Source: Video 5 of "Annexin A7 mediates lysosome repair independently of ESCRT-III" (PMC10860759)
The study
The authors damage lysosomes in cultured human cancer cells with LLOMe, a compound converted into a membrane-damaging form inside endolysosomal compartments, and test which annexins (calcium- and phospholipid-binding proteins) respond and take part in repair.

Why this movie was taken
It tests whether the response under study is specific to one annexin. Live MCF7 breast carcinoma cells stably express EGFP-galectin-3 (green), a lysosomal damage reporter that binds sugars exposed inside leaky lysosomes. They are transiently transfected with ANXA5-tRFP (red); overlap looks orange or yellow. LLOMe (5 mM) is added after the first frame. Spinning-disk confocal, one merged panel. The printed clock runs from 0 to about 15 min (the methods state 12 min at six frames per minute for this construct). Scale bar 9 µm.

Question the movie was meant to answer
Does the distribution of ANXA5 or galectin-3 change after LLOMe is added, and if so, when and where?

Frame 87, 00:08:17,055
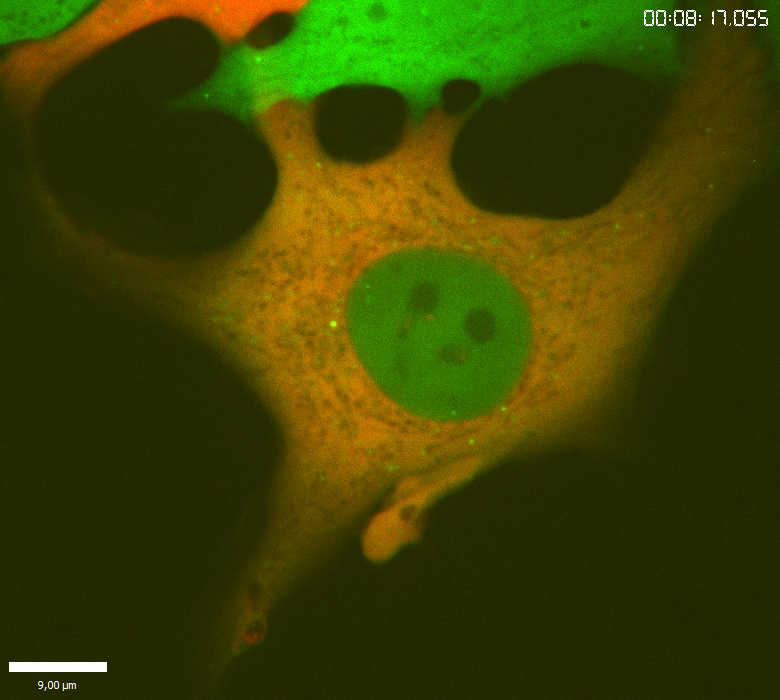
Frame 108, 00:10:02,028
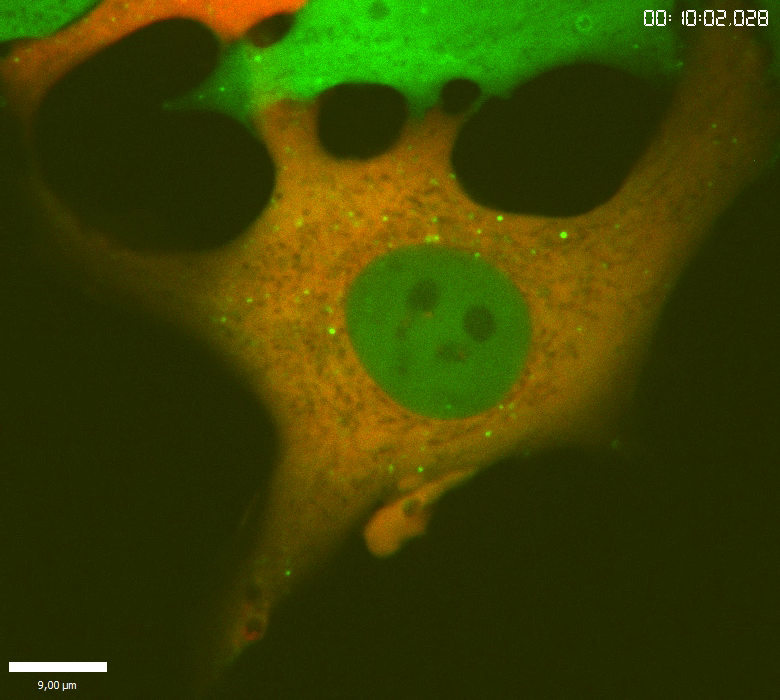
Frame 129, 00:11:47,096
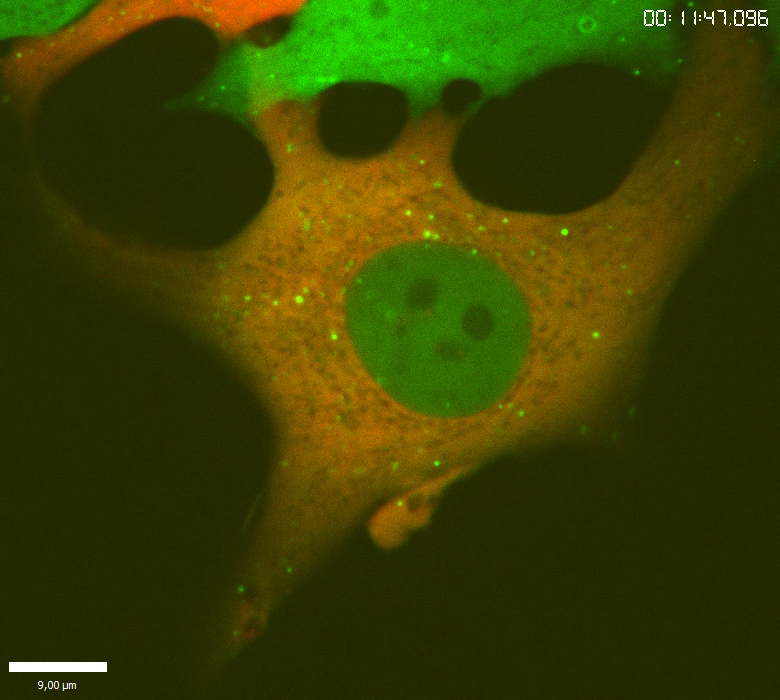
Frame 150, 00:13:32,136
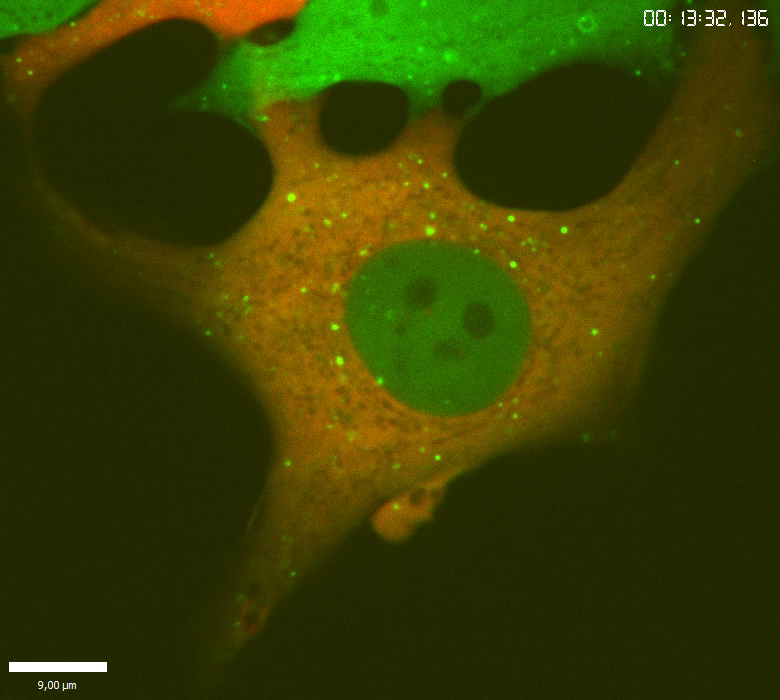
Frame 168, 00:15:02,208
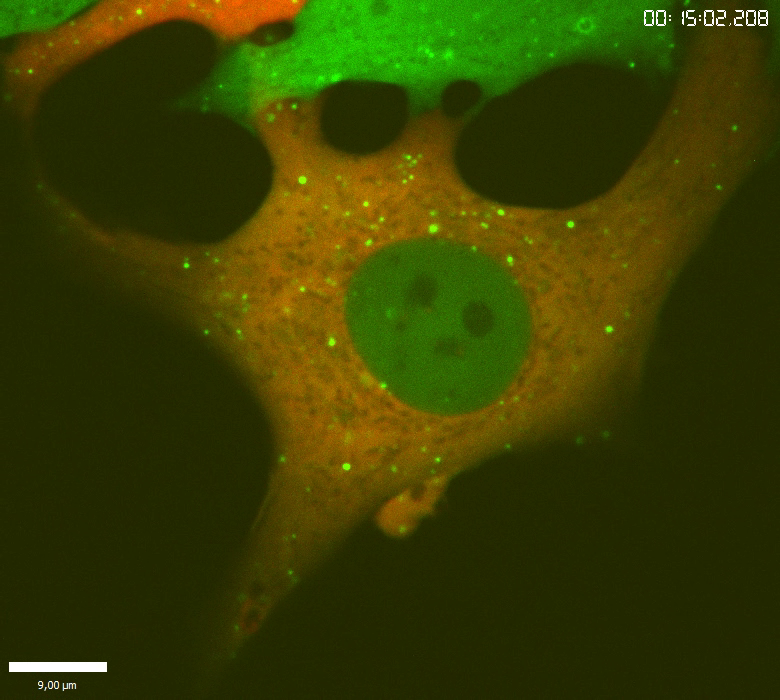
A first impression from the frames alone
A pre-existing vacuole is breached in two steps: its lumen fills, then its rim becomes lined. Seen: the notes record a vacuole about 1 µm across that stays dark until about 7:50. Its interior then brightens, and a galectin-3 rim appears from about 8:30 and strengthens until about 13:30. In the late sheets it is a clear ring in this cell. Known: galectin-3 needs a membrane breach to reach lumenal sugars. Inference: soluble entry and binding to the lumenal face are separated by tens of seconds in a single compartment, which ordinary puncta are too small to show. No visible swelling precedes the breach, which argues against osmotic bursting as the only route. The sequence could report how large the hole is and how slowly binding sites are occupied.

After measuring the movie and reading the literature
Galectin lights a breached vacuole's rim and centre together
In one vacuole in one living cancer cell, seen about seven and a half minutes into a recording with a lysosome-damaging drug, the edge and the centre began to take up a fluorescent damage sensor within about five seconds of each other, so a separate filling step before lining is not shown.

The decisive tests are missing: no lumen marker, no binding-dead galectin-3, no z-stack and no vehicle movie. What follows concerns one vacuole in one cell of one movie.

Galectin-3 binds sugars on the inner face of leaky lysosomes. Most are too small to show more than a dot. The first reader noticed one large enough to resolve, and proposed that its lumen fills first and its wall is lined tens of seconds later.

The vacuole is real. It is about 1.2 µm wide, present from the first frame, dark for more than seven minutes, and ends as a ring about 1.5 times brighter than nearby cytosol.

The order is not supported. The rim begins to rise at frame 79 and the centre at frame 80; both reach half of their final change at frame 90. A filling phase would raise the centre 2.8 times more than the rim. The measured ratio in the first six frames is 0.93, or 0.90-1.16 across six tracking variants. Simulated sequences on the movie's own noise show that the test would have caught a lining delay of 20 seconds or more, though not one of 5-10 seconds. The eye sees the lumen first because the wall signal must climb above bright cytosol before it looks like a ring.

Some evidence goes against this reading. The vacuole moved about 0.25 µm as it brightened, and its dark core shrank. If it truly collapsed while filling, a delay of 10-30 seconds could be hidden. A limit that does not depend on size comes from the rim exceeding cytosol, which neither fill, shrinkage nor focus can produce: lining is certain by 30-35 seconds after onset.

The lumen signal is not a measure of free protein, because light from the wall above and below contributes anywhere from a few percent to about 70% in later frames. Hole size and binding speed cannot be extracted. Swelling is also undecided: apparent radius grew about 8% and then stayed flat for three minutes before breach, with an image jump in between.

No dark vacuole could be followed into a ring in four other movies. The paper reports puncta only; Fig. 2G shows this field with its zoom elsewhere. Galectin-3 at the perimeter of damaged lysosomes is published, as is slow galectin-3 recruitment. What remains is one well-resolved example of a known response. A wall-first reading is possible but rests on two frames. Free GFP as an entry marker beside a binding-dead galectin-3 would decide it.

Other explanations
1. Fill, then lining tens of seconds later (the finding): about 8%. Against; a lag over about 30-35 s is excluded without assuming constant size. For: fill plus real shrinkage could hide a 10-30 s lag, and a 5-10 s lag is within error.
2. Wall first, free lumen lagging because entering galectin is captured at the wall: about 10%. For: ratio 0.67 (0.43-0.91) at frames 79-80, and fitted fill of 0-0.06 with a positive shell term in 6 of 6 fits. Against: rests on two frames; the 81-84 ratio is near 1; model dependent.
3. Depth change or shrinkage of an intact vacuole alone: about 2%. Cannot raise the rim to 1.5 times cytosol. As a contributor, quite possible.
4. Galectin on the cytosolic face or on a wrapping organelle: about 5%. The gain peaks slightly inside the old edge, within blur, so not excluded.
5. ANXA5 ring: the red rim rises about 1 grey level in a cell with red at background; bleed-through or compression is the likelier reason.

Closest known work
Nearest: PMC12128658 (opened, passages). Fixed cells; galectin-3 ring at the perimeter of damaged small lysosomes after chloroquine, galectin-3 puncta with LLOMe. Same: perimeter ring after lysosome damage. Differs: no live timing of rim and centre. Left as new: one live, resolved example, not a new principle.
PMC7156650 (opened, passages): galectin-3 recruitment to drug-damaged vesicles is often too slow to pinpoint to one frame. Same: gradual rise. Differs: rim and lumen not separated in the passages read.
PMC7416114 (opened, passages): two-stage breakage, sphingomyelin exposure then galectin-8; a different sequence.
PMC12871838 (opened, passages): LLOMe amyloid ruptures lysosomes; swelling and rupture separable, so the anti-osmotic inference is not new.
PMC5401879 (opened, passages): microinjected dextran enters damaged vacuoles; an entry assay of the kind needed.

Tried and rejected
Ring search in late frames of five movies: the known ring is the top non-clock hit in the main movie; no convincing second ring on the sheets shown for main, Video3 and Video4; Video1 and Video2 hits were listed but not cropped. Sphere-plus-shell fits: the best fit sits at the lower edge of the lateral blur grid in both runs, so their absolute fill values are not relied on. Octant profile: all sides rise together with a modest lag to the east, so no entry point is located. A grey disc at x about 378 was not used as a control because it is probably a nucleolus.

